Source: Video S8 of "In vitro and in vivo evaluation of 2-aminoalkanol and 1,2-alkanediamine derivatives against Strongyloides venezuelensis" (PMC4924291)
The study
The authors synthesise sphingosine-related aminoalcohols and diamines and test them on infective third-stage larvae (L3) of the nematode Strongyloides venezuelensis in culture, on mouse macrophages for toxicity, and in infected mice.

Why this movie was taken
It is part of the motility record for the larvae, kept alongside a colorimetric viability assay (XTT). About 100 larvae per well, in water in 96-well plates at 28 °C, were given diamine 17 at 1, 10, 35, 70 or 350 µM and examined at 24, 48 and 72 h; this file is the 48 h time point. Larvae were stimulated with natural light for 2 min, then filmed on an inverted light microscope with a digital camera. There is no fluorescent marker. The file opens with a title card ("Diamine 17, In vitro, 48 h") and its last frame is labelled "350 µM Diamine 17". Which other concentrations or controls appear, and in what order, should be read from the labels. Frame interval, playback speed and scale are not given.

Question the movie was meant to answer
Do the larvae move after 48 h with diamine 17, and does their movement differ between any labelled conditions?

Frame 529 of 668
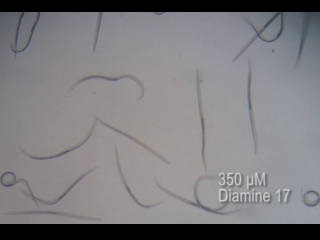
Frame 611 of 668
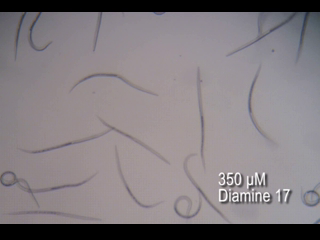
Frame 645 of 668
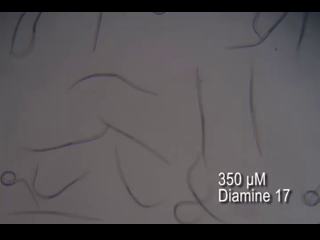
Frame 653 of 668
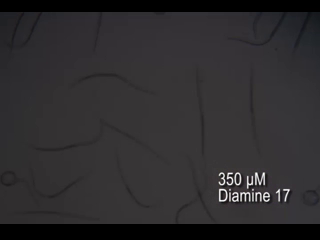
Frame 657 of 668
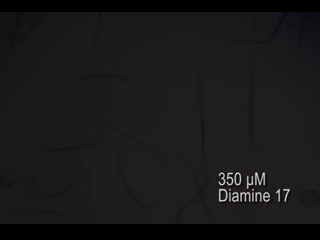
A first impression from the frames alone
Bending at 350 µM is often confined to part of the body. Seen: the upper central larva keeps its arched left half while its right half opens from a hook to a shallow wave (529-600). The V's left arm mostly hooks at its junction end while its outer part stays a shallow curve, with one whole-body arch at 582. In the right-hand larva the lower half swings most. Untreated larvae more often remodel the whole body between sampled frames. Inference: the drug may weaken wave propagation or one body region (pharyngeal or intestinal half) before it abolishes movement. A whole-field stillness score would miss this. Substrate contact or a partly stuck body are alternatives.

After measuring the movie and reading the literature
Drugged worm larvae bend mostly one half
In four parasitic worm larvae tracked at the highest drug dose, the paler half of the body did two to four and a half times more bending than the darker half, but the one untreated larva that could be tracked leaned the same way, so a drug effect on one body region is not shown.

The deciding test could not be run: only one untreated larva was trackable, the frame interval is unknown, and the heads are not resolved. What follows is a small-sample result.

The observation is real. In 3 of 3 larvae that the first reader named at 350 µM diamine 17, one half changes curvature 4.5, 2.3 and 2.0 times as much as the other. A second tracking method, run on two, gave 3.9 and 2.0, and the bias survives when the outer fifths are left out. 'Confined' fits only the upper central larva; the quieter halves of the other two still bend through about 50 degrees. These larvae were chosen for looking uneven, and a neighbour at lower left bends both ends, so no rate for the field follows.

A regularity the first reader did not note is that the moving half is the optically paler one, in 6 of 6 tracked larvae whose halves differ in brightness. A small bright spot lies near the boundary. The paler half is probably the long oesophageal region and so the front, but that is inferred. A seventh larva, at 70 µM, bends one half 1.6 times more, but its halves do not differ usefully in brightness.

The proposed meaning, that the drug weakens one region first, is not supported. The reader's own refuting condition was the same restriction in untreated larvae, and the one untreated larva measured, in Video S7, shows a milder form of it: 2.79 against 1.64, ratio 1.7. At 35 µM one larva has 3.7 and at 70 µM one has 1.6, so the ratios do not rise in order with dose. A diamine 18 larva in Video S11 at 350 µM gives 3.5.

Evidence also points the other way. All 4 ratios at 350 µM exceed the untreated one. The quiet half seems to lose more than the moving half, and the diamine 18 larva's moving half is as active as the untreated one, which simple overall weakening does not predict. I therefore put ordinary uneven bending in less active larvae at about 60%, and a regional drug effect at about 25%. Contact with the well floor may contribute. Whole-field motion is lower at 350 µM in 4 of 4 movies, though larval density differs and two share a control.

The controls are less independent than they look: S8, S11 and S2 share the 48 h untreated field, and S7 and S1 the 24 h one.

The paper scores movement as present or absent and does not, in the parts read, describe regional bending. Head-generated bending is the basis of a C. elegans model. What is new is a modest measurement in a handful of larvae.

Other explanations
1. The drug weakens the darker, probably posterior half first (about 25%). For: 4 of 4 ratios at 350 µM are above the untreated one, and the diamine 18 larva keeps an untreated-level moving half with a quiet half of 0.79. Against: bias in the 1 of 1 untreated larva, 3.7 at only 35 µM, about 1.6 at 70 µM, and the 350 µM larvae were chosen for looking uneven. Test not run: curvature-wave phase along the body.
2. Darker half resting on or stuck to the well floor (about 12%). For: the upper larva's dark arch hardly changes (17 deg). Against: the same optical half is quiet in 6 of 6, and the V left arm and right-hand larva move the dark half. A denser half settling first would still fit. Not testable in one focal plane.
3. Tracking, compression or focus artefact (about 3%). Two methods agree in 2 of 2 larvae, the inner-body measure agrees, and it is visible by eye.

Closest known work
Nearest opened: PMC3391229 (passages). C. elegans curvature is modelled as generated in the head segment and propagated backwards. Same: the head drives bending. Differs: crawling on agar, no drug, another species, no claim of strong damping along the body.
Not opened (abstracts only): PMC6010301, head bending in C. elegans steering has its own motor control; no drug. PMC8308562 and PMC10938758, whole-organism motility screens of nematode larvae; no per-region measure seen.
Searches for region-specific paralysis in Strongyloides or anthelmintic assays gave no match; they cover titles and abstracts only.
Left as new: only the measured pale/dark bending ratio in a handful of S. venezuelensis L3.

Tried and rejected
- Untreated 48 h lower larva: ridge-track lengths jumped between 25 and 89 px, rejected. So there is no same-movie untreated measurement.
- Second untreated 24 h larva (S1, horizontal): whole-track ratio pale/dark 0.79, which goes AGAINST the rule, but the snake jumped to a neighbour after about frame 123 and the value is not usable either way.
- 70 µM larva: one half bends 1.6 times more, but brightness does not separate the halves (0.774 vs 0.784) and the moving tip was truncated; left out of the 6-of-6 count.
- 35 µM larva: its moving end reaches the frame edge from about frame 377 and the tip is slightly cut earlier, so 3.7 is approximate.
- S7 350 µM right-edge larva: tracker locked on to the label, rejected.
- Lower-left larva at 350 µM: qualitative only (crossing errors).
- Checks failed or gave no usable result and were redone.
- Whole-field motion cannot test regional restriction.
- Wave propagation not measured: duplicated frames, unknown interval.

